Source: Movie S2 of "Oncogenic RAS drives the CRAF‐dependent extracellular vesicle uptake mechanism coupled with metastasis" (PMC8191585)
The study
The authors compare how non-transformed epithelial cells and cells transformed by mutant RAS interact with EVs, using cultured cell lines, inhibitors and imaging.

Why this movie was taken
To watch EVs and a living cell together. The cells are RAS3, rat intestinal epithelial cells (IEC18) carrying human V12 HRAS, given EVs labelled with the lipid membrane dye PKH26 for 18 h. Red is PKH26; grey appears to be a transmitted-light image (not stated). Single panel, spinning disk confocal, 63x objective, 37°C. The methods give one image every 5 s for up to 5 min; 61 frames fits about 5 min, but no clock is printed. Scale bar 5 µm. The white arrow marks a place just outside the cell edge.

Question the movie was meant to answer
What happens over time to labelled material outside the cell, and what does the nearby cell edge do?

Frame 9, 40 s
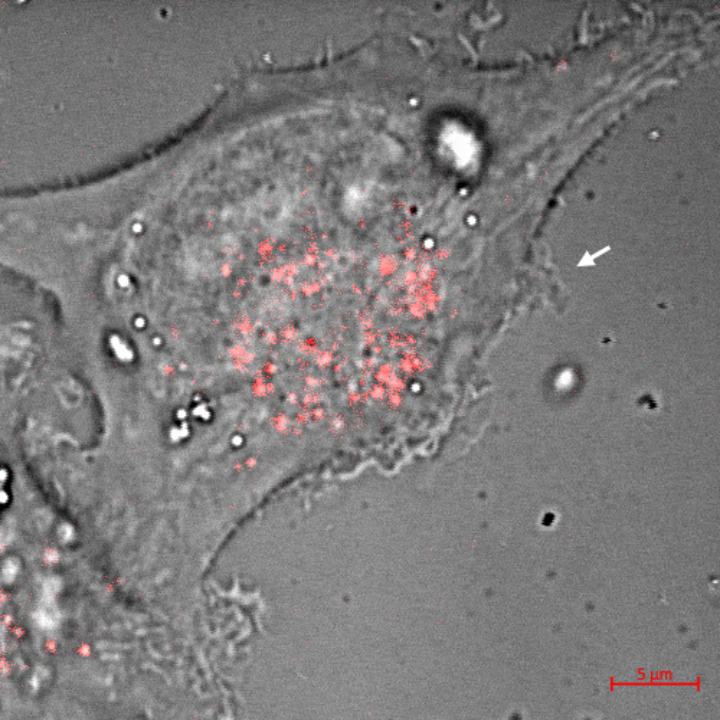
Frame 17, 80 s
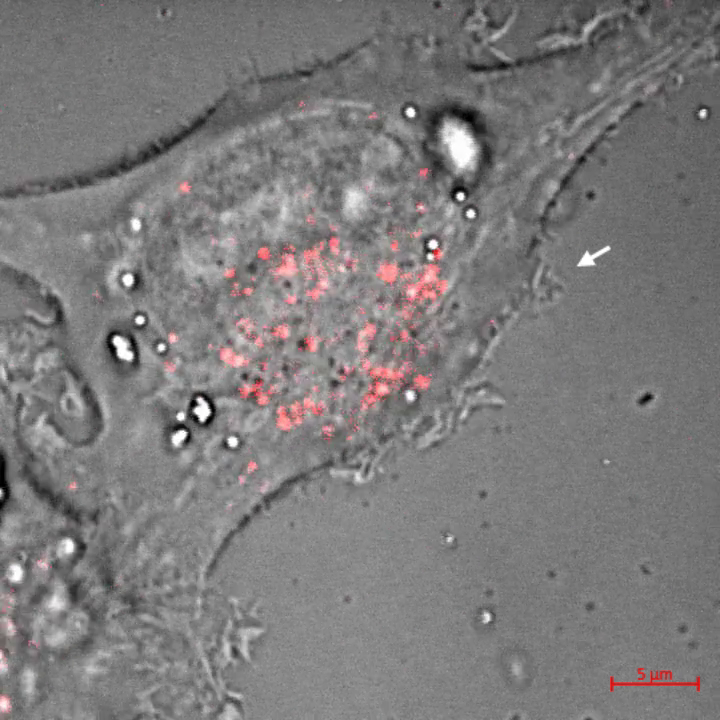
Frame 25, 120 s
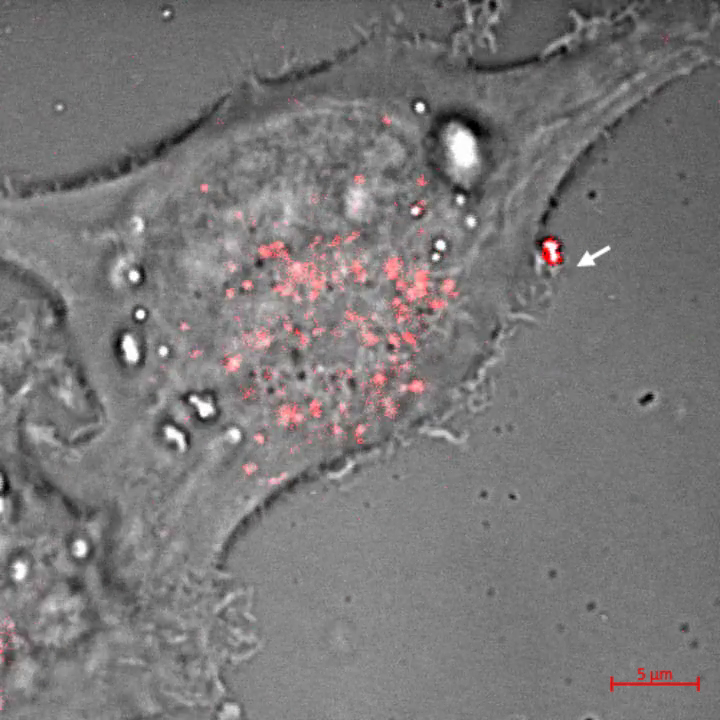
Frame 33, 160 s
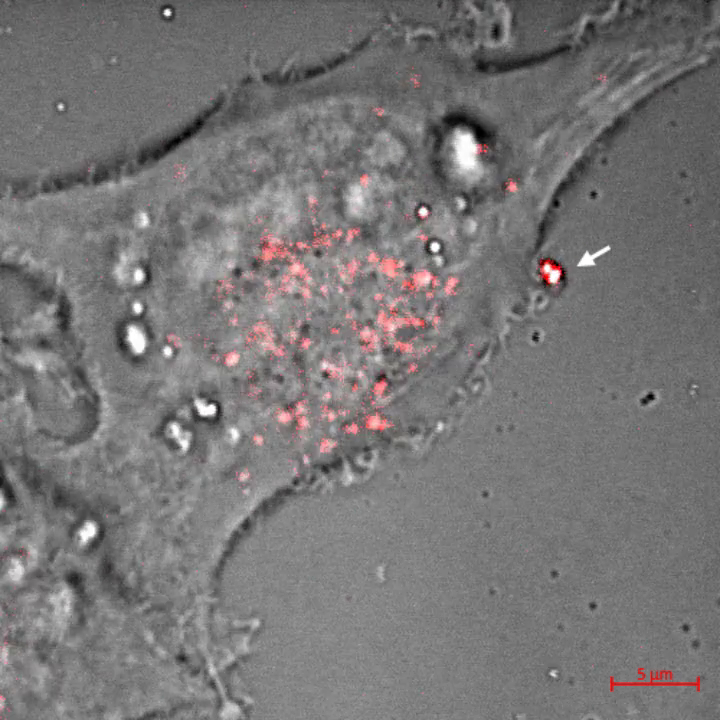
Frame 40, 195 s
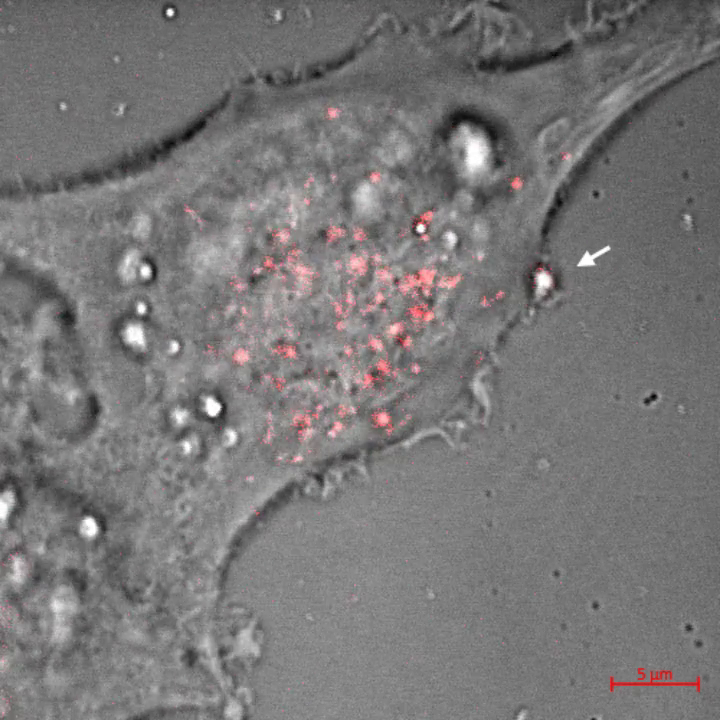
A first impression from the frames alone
Touch, release, then lasting capture at nearly the same site. Frames: the body touches thin projections at 90 s, is about 2.4 µm away at 95 s, blurs at 100 s, is back at the margin by 110-115 s and then stays to the end. It settles loosely until about 135 s. Inference: binding may be probabilistic, needing the right receptor patch, body orientation or snagging by a projection. A projection lengthens and branches between the two encounters, so active capture is possible but not shown. Established: EVs can bind filopodia in other cells. The body is too large to be a single small EV, and its identity across the out-of-focus frames is inferred.

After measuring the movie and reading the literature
Drifting dye-labelled clump brushes cell, later sticks
In one recorded event, a micrometre-sized dye-labelled clump drifting at random beside one RAS-transformed cell came right up to its edge in a single image, was away five seconds later, and about 20 seconds after that stuck near the same place for the rest of the movie; the first 'touch and release' cannot be told from ordinary random drift.

What is missing comes first: this is one body, one cell, one capture, in one focal plane at 5 s intervals, with no beads, untransformed cells or blocked receptors. Mechanism is untested.

The movie shows a RAS-transformed rat epithelial cell with a large PKH26-positive body in the medium beside it. At about 1-1.4 µm it far exceeds the 152 nm average of the EV preparation, so it is probably a clump.

The reader's sequence is there. At 90 s the body's rim meets the thin projections within what the microscope can resolve. At 95 s it is 2.3 µm away, at 100-105 s only a blurred ring, and at 110-115 s back, 0.9 µm from the earlier spot. It never leaves again. It shifts by up to 0.92 µm per frame until 135 s, then by at most 0.27 µm in all 33 later steps. Loose then firm holding is seen. It requires adhesion: four such small steps in a row occur in fewer than 0.1% of simulated free paths.

'Touch and release' is weaker. Before capture the body diffuses: mean squared displacement grows linearly, and steps are uncorrelated and undirected. The exit at 90-95 s is an average step; closeness lasts one frame; and the body had approached before, at 5 s and 70-75 s.

Some results speak against mere chance. A sticky edge recatches the body at the same stretch in about 42% of runs from its 95 s position, but in only 4-8% from the 100-105 s positions, where height is a guess. The three steps after 90 s are also somewhat short. A failed first bond therefore remains possible, at about 17%.

A projection lengthens towards the body at 95-100 s and is Y-shaped at 105 s. It stops about 0.7 µm short, the body lands on a different projection, and a control margin fluctuates more. Active capture is not shown. Identity rests on continuity and on there being only one such body.

Movie S1 offers no comparable encounter. The paper cites this movie only as suggesting engulfment near ruffles, and proposes proteoglycan-fibronectin bridges. None of its five figures shows this event. In PMC8275823, 19-38% of large EVs placed on neurons fail to adhere, and attached ones may be tethered or immobile.

Verdict: one real capture with loose-to-firm settling, preceded by what is most simply a near pass.

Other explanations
1. Real weak binding that broke, then a successful bind (probabilistic adhesion): about 17%. For: rim abuts projections at 90 s; steps after it are rather short; chance return from the 100-105 s positions is only 4-8%; heparin, KCl-wash and heparinase data make a specific bond plausible. Against: one frame, average exit step, no dwell.
2. Active capture by a projection: about 10%. For: a projection lengthens towards the body at 95-100 s and is Y-shaped at 105 s; bright structure in a box there rises from 105-120 px to 174-204 px at 105-110 s. Against: at 95 s it ends 0.7 µm short; the body lands on a different, upright projection about 1-2 µm away; the control margin fluctuates far more (0 to 472 px), and projections moved before any contact. The box test is weak because the body itself enters the box in some frames.
3. Different particles at 90 s and 110 s: about 3%. For: defocused frames between. Against: continuous series in frames 20-23, only one such body.
4. Image drift or focus jump: excluded as the cause; fixed dust is stationary over the event; slow drift of up to about 0.8 µm comes only later.
5. Non-specific sticking of a dye or EV aggregate: fits the best explanation and cannot be separated from specific binding here.

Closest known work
Nearest, PMC8275823 (passages opened): large astrocyte EVs in medium attach randomly to neurons; after a 30 s tweezers-held contact 81% stay on somata and 62% on neurites, so some contacts fail; some attached EVs show tethered Brownian motion, others are immobile. Same: failed contacts, loose and fixed states. Differs: neurons, tweezers, bead and PrP-knockout controls. Left as new: only one uncontrolled instance of spontaneous loose-to-firm settling on a RAS-transformed epithelial cell.
PMC11558145 (passages opened): floating coacervates settle randomly and protrusions seem involved in capture. Differs: synthetic cargo, no touch-release claim in the passages read.
PMC13507399 (passages opened): virus on heparin surface, loosely and firmly bound, multivalent stabilisation; cell-free.
PMC5491521 (abstract only): bacterial adhesion becomes irreversible through multiple reversible tethers.
PMC12042775, PMC11903687 (abstracts only): single-particle EV binding and uptake.
PMC4862869, tried from memory as the filopodial-surfing paper, is not in the open collection: untested.

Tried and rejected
Automatic body-to-cell gap: failed, picked up the body's halo and the printed arrow; replaced by profiles and zooms. Directed approach: none found, drift within error and step autocorrelation -0.03. Projection response: box signal rises, but the control margin varies more and the body contaminates the box; inconclusive. Repeat in Movie S1: no comparable free body. A small dark unlabelled particle at a projection tip at 70 s is gone at 75 s: one-frame closeness also occurs with debris, n = 1. Red loss after 190 s not taken as uptake, because cell-wide red falls steeply too and focus shifts. My first recatch figure (42%) used only the 95 s position; from 100-105 s it is 4-8%, so I lowered my confidence. Searches found no exact match.

